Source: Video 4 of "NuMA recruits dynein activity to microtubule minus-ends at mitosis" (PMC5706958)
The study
The authors use laser ablation and live imaging in dividing mammalian cells to ask how the motor dynein, its partner dynactin and the microtubule-binding protein NuMA come to be located where they are on spindle microtubules. Kinetochore-fibers (k-fibers) are microtubule bundles with plus-ends at chromosomes; cutting one with a laser creates new minus-ends inside the spindle.

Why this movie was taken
It films a mitotic PtK2 (rat kangaroo kidney) cell expressing GFP-NuMA, with dynein-dynactin inhibited by overexpressing p50 (dynamitin). Green should be GFP-NuMA and red spindle microtubules (siR-tubulin dye in the methods); the caption does not state the colours. Single spinning-disk confocal slice, one panel. 'X' marks the ablation site, '*' the plus-end of the cut k-fiber, and the arrowhead its new minus-end. The clock is min:s, with 00:00 the first frame after ablation; it runs from -01:21 to 01:21. Frames were typically 7 s apart before and 3.5 s after ablation. Scale bar 5 µm.

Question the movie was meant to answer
When dynein-dynactin is inhibited, how do the GFP-NuMA signal and the cut k-fiber behave before and after ablation?

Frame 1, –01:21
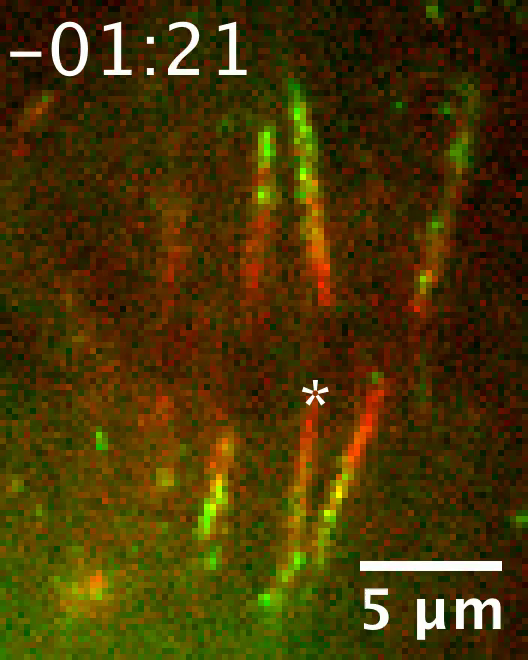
This metaphase-like spindle holds its chromosomes, unlabelled here, in the dark gap between two opposing sets of k-fibers, whose plus-ends bind kinetochores and whose minus-ends lie poleward. In mammalian spindles, NuMA binds microtubules and partners with dynein-dynactin, which walks toward minus-ends, hauling k-fibers along neighbouring microtubules and gathering them into focused poles. Excess p50 breaks up dynactin and so should disable that pulling. Cutting a k-fiber will expose fresh minus-ends away from the pole, testing whether NuMA can find them without working dynein-dynactin, and whether the severed piece can still be pulled poleward.

Before the cut, the spindle already looks poorly focused: k-fibers run as separate, splayed bundles rather than meeting at a common pole, and a compact tubulin-rich spot, possibly a centrosome, sits apart from them, although a single slice could hide some connections. NuMA is nonetheless polarised along individual fibers, patchy and strongest on their poleward stretches, while the segments near the plus-ends carry mostly tubulin signal. The target fiber, its plus-end marked by the asterisk, follows this pattern, with NuMA clusters at its bent poleward end. NuMA enrichment toward minus-ends therefore persists here, though any residual dynein activity cannot be judged from this frame.

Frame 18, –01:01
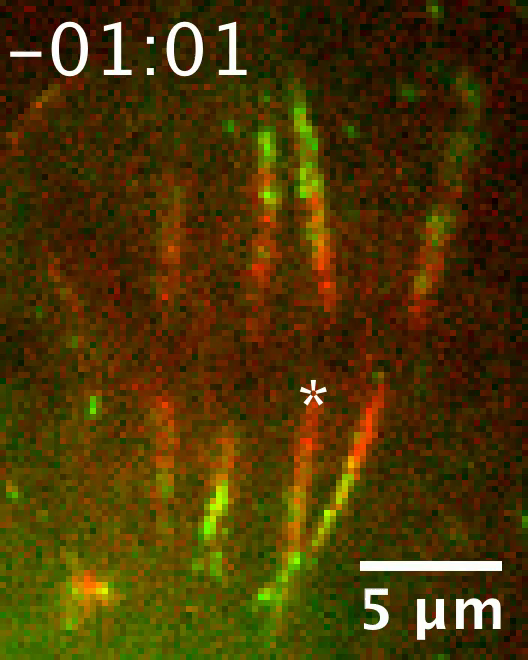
The spindle holds a near-steady, unfocused state in the 20 s since the last note. The target k-fiber keeps its length, its bend and its plus-end position, and neighbouring fibers neither gather toward a shared pole nor close the distance to the possible centrosome. This fits weakened dynein-dynactin pulling, though 20 s is short for judging pole focusing. Two fainter k-fibers on the side nearer that spot become easier to follow, one in each half-spindle; they probably drifted or tilted into the optical slice rather than assembled anew.

NuMA stays concentrated on the poleward stretches, including the target's bent end, while the plus-end segments remain tubulin-rich. Individual patches change slightly, but the polarity along each fiber does not. NuMA may be exchanging with the cytoplasm while its overall distribution is maintained, which this movie cannot resolve. This stability gives a useful baseline: the target's middle carries comparatively little NuMA before the cut.

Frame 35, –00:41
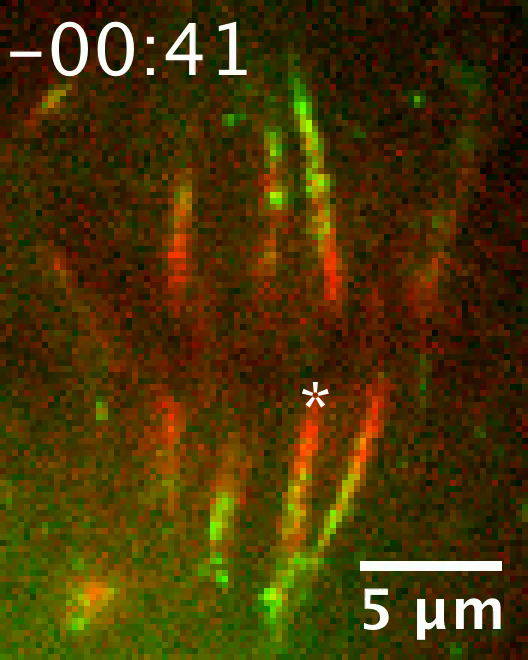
The spindle is still in its unfocused steady state, with no sign of its k-fibers being gathered toward a common pole. In the half-spindle opposite the target, an outer k-fiber fades in both NuMA and tubulin while one on the other side brightens. The paired changes suggest the bundles are tilting or drifting through the optical slice, rather than one disassembling and another growing.

A compact NuMA patch partway along another k-fiber in that half holds nearly the same place for 20 s, with no visible run toward the minus-end. It may be bound to minus-ends staggered inside the bundle, since not every microtubule in a k-fiber spans its full length; this is a guess. On the k-fiber beside it, by contrast, the NuMA nearest the plus-end shifts poleward by about 0.4 µm while that fiber's plus-end stays put. Slow poleward flux of the lattice, residual transport or tilt could each do this.

The target stays intact and bent, with NuMA gathered and brightening at its poleward tip, and its tubulin strengthens along the plus-end half, probably as it settles into the slice. Its NuMA also reaches patchily into the mid-fiber, so my "little NuMA" baseline holds best for the plus-end half.

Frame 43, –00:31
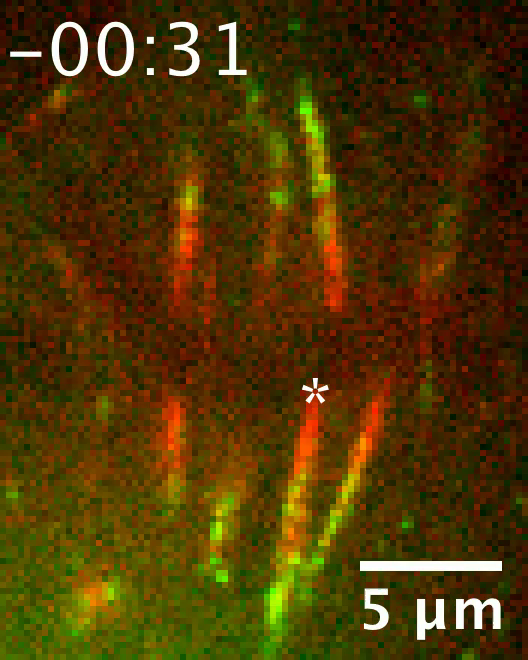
The spindle keeps its unfocused arrangement, and the k-fibers neither shorten nor move toward a common pole in these 10 s. The clearest change is at the target's poleward end: its tubulin now leads almost straight into an elongated NuMA cluster, which brightens by about a quarter, and the neighbouring k-fiber's NuMA-rich end lies close beside it. The bend I assigned to the target may therefore have been partly this neighbour's end crossing or joining the same cluster. The two fibers probably swivelled slightly or shifted in depth, which could also account for the brightening. Their closeness could reflect local crosslinking, perhaps by NuMA or by residual motor activity, without the force to focus a whole pole.

In the opposite half, the compact mid-fiber NuMA patch dims but stays in place, so at least this patch shows no poleward transport. An adjacent k-fiber shows NuMA capping the poleward end of a tubulin-rich bundle, so the minus-end bias persists just before the cut.

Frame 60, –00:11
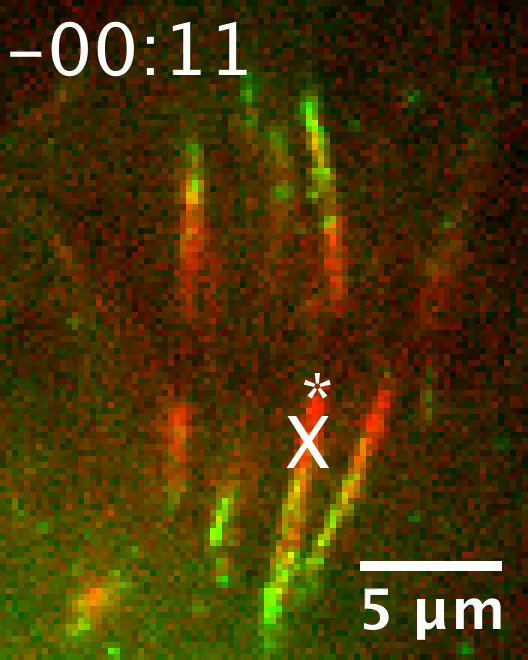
The cut site is now marked on the target k-fiber, about 1.5-2 µm from its plus-end, in the tubulin-rich segment that carries little NuMA. The fiber shows no sign of severing yet: its two sides stay aligned and its plus-end holds position, although the X hides the site itself. Cutting here should leave a short plus-end stub whose new minus-ends lie far from the existing NuMA cluster. NuMA appearing there would therefore point to fresh recruitment, and the stub's movement, or lack of it, would test for residual poleward pulling.

The spindle otherwise stays unfocused. The target and its neighbour keep their NuMA-rich ends close together without drawing in further, which fits local crosslinking with little net force. In the opposite half, NuMA extends farther along the poleward end of one k-fiber, while the central fiber with the stationary patch fades in both signals, probably through tilting or drift in depth.

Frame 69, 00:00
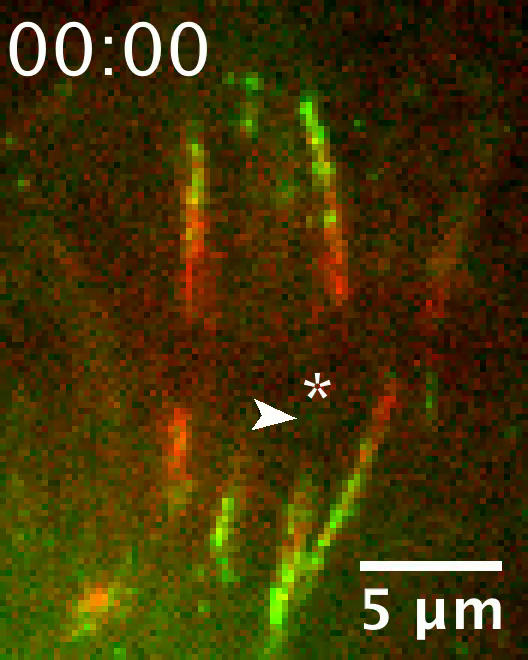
The target k-fiber has probably just been severed. Tubulin signal is lost from the asterisk through the cut site, and a poleward remnant begins roughly 2–2.5 µm beyond the arrowhead. Part of this loss is probably laser bleaching, since tubulin on the neighbour's plus-end segment also drops by about half while the fiber stays continuous and keeps its NuMA. Bleaching would also explain why the plus-end stub, which should remain kinetochore-bound, is nearly invisible. The remnant's newly exposed plus-ends may have depolymerised too: in other PtK2 spindles this segment shrinks quickly (PMC10348741), and the 11 s since the last frame leave time for that, but bleaching hides how much.

The arrowhead marks the stub's new minus-ends, about 1 µm from the plus-end, and no NuMA stands out there yet. That is the zero point for recruitment. The old NuMA cluster stays at the remnant's poleward end, still beside the neighbour's, so severing has not immediately released it. The other k-fibers keep their splayed arrangement, and the stub is too faint to judge for poleward movement.

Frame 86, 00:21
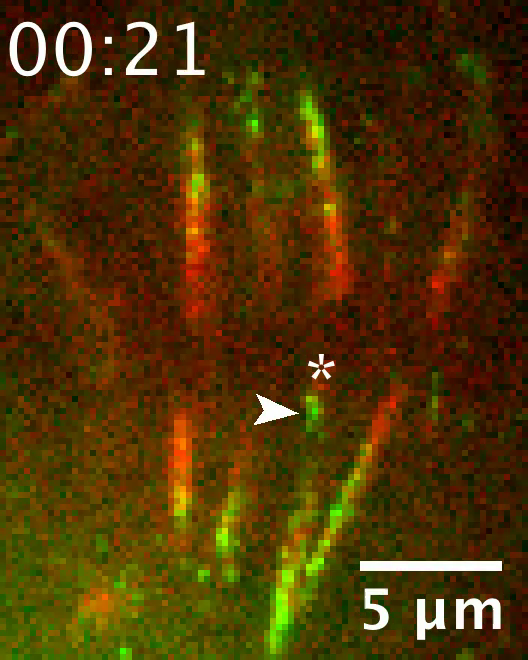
NuMA is now accumulating on the stub's new minus-ends, even with dynein-dynactin inhibited. A faint signal appears beside the arrowhead at about 5 s, is distinct by 10 s, and becomes a compact bright patch by 16-21 s, several times brighter than the NuMA on this segment before the cut. Recovery from bleaching alone would not explain this enrichment. No patch moves from the old cluster to the stub, so NuMA is probably captured from the surrounding cytoplasm by exposed minus-ends rather than carried in by dynein, though residual motor activity remains possible. Purified NuMA likewise binds laser-cut minus-ends with no motor present (PMC11812572).

The stub is not drawn poleward. Its NuMA-marked minus-ends stay within about 0.2 µm of where they first appeared, while the marked plus-end moves about 0.7 µm away from the pole. The facing k-fiber, probably its sister, hardly moves, so the gap between their plus-ends narrows from about 2.9 to 2.3 µm, as expected if cutting the fiber lets the stretched centromere relax. NuMA binding therefore appears separable from pulling, which in mammalian spindles needs dynein.

The old remnant keeps its NuMA-rich end, but its cut-side micrometre loses nearly half its tubulin and some NuMA. Slow disassembly or tilt could do this. Other k-fibers stay splayed.

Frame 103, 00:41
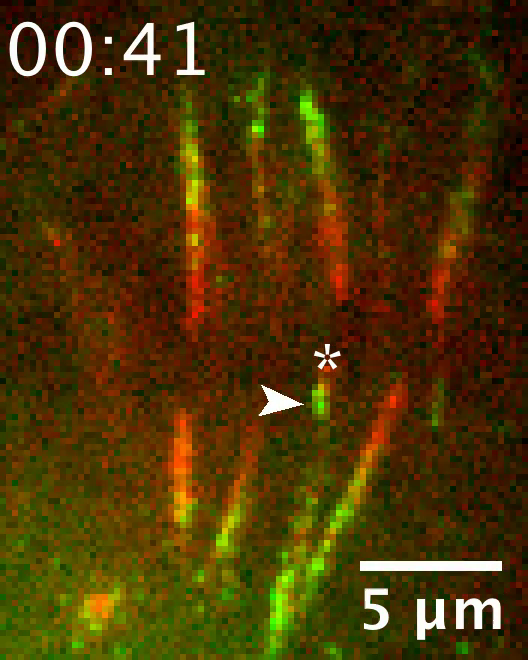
NuMA now holds its place at the stub's minus-ends. After the rapid build-up of the first 20 s, the patch gains only about another fifth and stays compact and bright at the arrowhead, as if binding there is approaching saturation or a steady exchange. A little tubulin signal links it to the asterisk and strengthens, supporting a short, kinetochore-attached stub that survived the cut.

The stub still isn't hauled poleward. Its NuMA patch and marked plus-end instead shift together by about 0.3-0.4 µm toward the opposite half-spindle, keeping their spacing. In the control cell filmed for the same study, the plus-end of a NuMA-loaded stub travels about 2 µm poleward within the same 40 s; here the NuMA-loaded end appears to lack an effective motor. The facing k-fiber's plus-end stays nearly still, so the gap between the two plus-ends closes further, to about 2.0 µm. If the two are sisters, as seems likely, the drift is centromere stretch relaxing after one side lost its anchorage, rather than the facing fiber shortening.

The remnant's cut-side stretch is fainter and patchier, from slow disassembly or tilting out of the slice, while its poleward NuMA persists. The other k-fibers stay unfocused.

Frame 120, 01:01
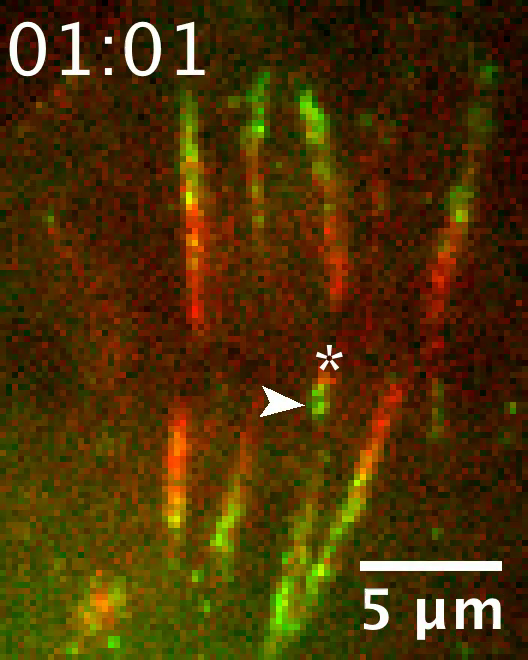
The stub has settled into a stalled state: NuMA stays bound at its new minus-ends, but nothing carries them poleward. Over these 20 s the NuMA patch flickers without growing or dispersing, and its spacing from the marked plus-end holds at about 1.5 µm, so the stub neither lengthens nor shrinks measurably. The earlier drift toward the opposite half-spindle has stopped, and the gap to the facing k-fiber's plus-end levels off near 2 µm, as expected if the centromere has relaxed and little net force remains on the chromosome; that is a guess, since neither is labelled. A full minute after the cut, the lack of transport is harder to explain as a delay in NuMA loading, and fits missing dynein-dynactin activity better.

The remnant still lies roughly 2-3 µm from the stub. Its cut-side stretch brightens in tubulin at about 50-56 s but has mostly faded back by 01:01. A passing change like this is more likely tilt than regrowth, and it leaves open whether the stretch is also slowly disassembling. Its poleward NuMA persists, and the other k-fibers shift only slightly, remaining splayed and NuMA-rich toward their minus-ends.

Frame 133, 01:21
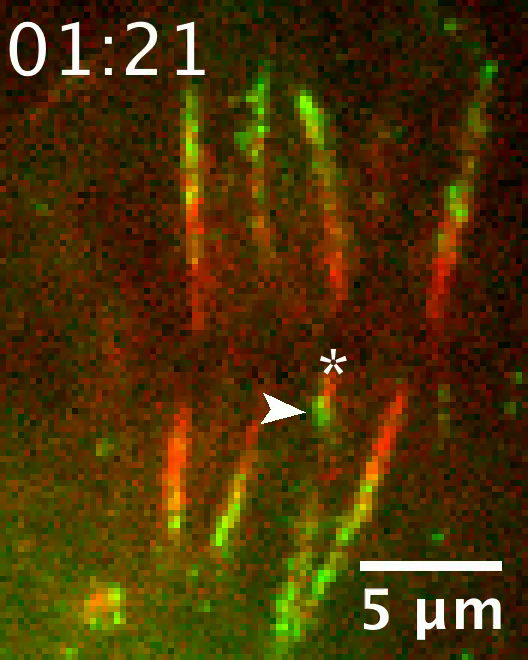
The severed stub ends the movie stalled: NuMA still marks its minus-ends 81 s after the cut, but no sustained poleward transport has begun. In the last 10 s the NuMA patch slips back poleward by roughly 0.2-0.3 µm and the marked plus-end by slightly less, undoing part of the earlier drift. The uncut neighbour's plus-end shifts the same way by about 0.3 µm in this single step, so chromosome jostling or tilt shared by that region explains it better than motor-driven reeling-in of the stub.

Tubulin becomes easier to see between the NuMA patch and the plus-end, perhaps as subunits exchange at the kinetochore or the stub tilts into the slice. Faint tubulin flecks lie in the gap, but no continuous bundle reconnects the stub to the remnant.

The remnant's poleward NuMA looks patchier but persists, and the other k-fibers remain splayed with NuMA toward their minus-ends. Together, these support NuMA recognising minus-ends without normal dynein-dynactin activity, which pulling and pole focusing appear to need.

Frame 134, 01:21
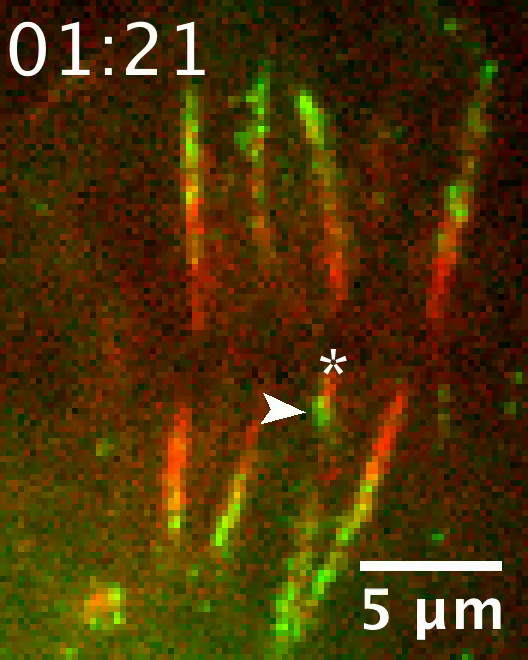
The spindle shows no further change: the clock still reads 01:21 and this is the same moment held, so it adds no time in which the stub could have moved or NuMA exchanged. It cannot count as extra evidence of stalling.

The final state stands as described. NuMA sits on the stub's minus-ends, a short tubulin segment links it to the marked plus-end, and the gap to the remnant remains without a continuous bundle. The uncut k-fibers stay splayed, with NuMA biased toward their poleward ends.

The observation ends 81 s after the cut, so slower transport later is not excluded. The movie also has no control cell and no dynein or dynactin label, so linking the missing pull to p50 rests on the treatment and on other work. NuMA's arrival at the new minus-ends is seen directly.

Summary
K-fibers bind kinetochores at their plus-ends and point their minus-ends poleward. NuMA marks minus-ends, and in mammalian spindles it works with dynein-dynactin to pull them into focused poles. In this p50-overexpressing cell, the k-fibers stay splayed from –01:21 to 01:21, and a tubulin-rich spot, possibly a centrosome, sits apart from them. NuMA is still enriched on their poleward stretches. At 00:00 the target k-fiber has lost tubulin signal across the cut site, probably through severing plus some bleaching, and no NuMA stands out at the stub's new minus-ends. NuMA appears there at about 5 s, is bright by 16–21 s, levels off by about 40 s and remains to 01:21. The stub is not carried poleward: its plus-end marker moves about 1 µm away from the pole by 00:41 and then nearly stops, while its NuMA-marked end shifts up to about 0.5 µm the same way and then partly back. The facing, probably sister, k-fiber hardly moves, so the gap between their plus-ends narrows from about 2.9 to 2.0 µm, as a relaxing centromere would. The poleward remnant keeps NuMA at its own minus-end but fades on its cut side. NuMA probably binds exposed minus-ends from the cytoplasm, as purified NuMA does on laser-cut microtubules (PMC11812572), while transporting them appears to need the motor.

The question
With dynein-dynactin inhibited, GFP-NuMA marks poleward k-fiber stretches before ablation (–01:21 to –00:11) and accumulates at the new minus-ends within about 5–20 s afterwards. The stub stays near the cut site, without sustained poleward transport (00:21 to 01:21), and the spindle remains unfocused. The movie answers clearly how both behave in this cell; 00:00, 00:21, 01:01 and 01:21 show it best. In the same study's control GFP-NuMA cell, the stub's plus-end moves about 2 µm poleward within 40 s, so the stall here stands out. The mechanism is only partly supported. One cell, without a dynein-dynactin label, cannot show how complete inhibition was, whether p50 alone caused the stall, or whether slower transport would follow.

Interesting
1. The stub may lengthen slightly. The distance from plus-end marker to NuMA patch grows from about 1.3 µm at 5–10 s to 1.5–1.7 µm later. Most of this comes early, as the plus-end moves off, so plus-ends could be adding tubulin while NuMA-bound minus-ends stay stable. Cut k-fibers in other p50-treated PtK2 cells regrow at 0.38 ± 0.42 µm/min (PMC10348741), which would allow it. Confidence is low, because the stub was nearly invisible at first and marker placement and tilt matter. Photoactivated tubulin marks and a kinetochore label would test it.

2. NuMA coats several micrometres of uncut k-fibers, not just their tips. Minus-ends may be staggered along the bundle, or NuMA may also bind the lattice. In the half-spindle opposite the target, one compact NuMA patch stays in place while the equatorward NuMA on an adjacent fiber shifts poleward by about 1 µm between –00:51 and 00:21. That is faster than the flux of 0.13 ± 0.15 µm/min measured in unfocused spindles (PMC10348741), so residual transport or tilt may contribute. The distribution is clear; its cause is not. Electron tomography, tubulin photomarks, or NuMA mutants lacking minus-end binding could separate these.

3. Part of the remnant survives 81 s after the cut, although this segment usually depolymerises quickly. Its cut-side micrometre loses about half its tubulin and NuMA, and any faster shrinkage in the 11 s before 00:00 is hidden by bleaching. What persists may include microtubules the laser missed, or be stabilised by crosslinking to the neighbouring fiber, whose NuMA-rich end lies beside it. Confidence is low to moderate, given tilt and bleaching. Volumetric imaging, and cutting isolated fibers or depleting crosslinkers, would test this.

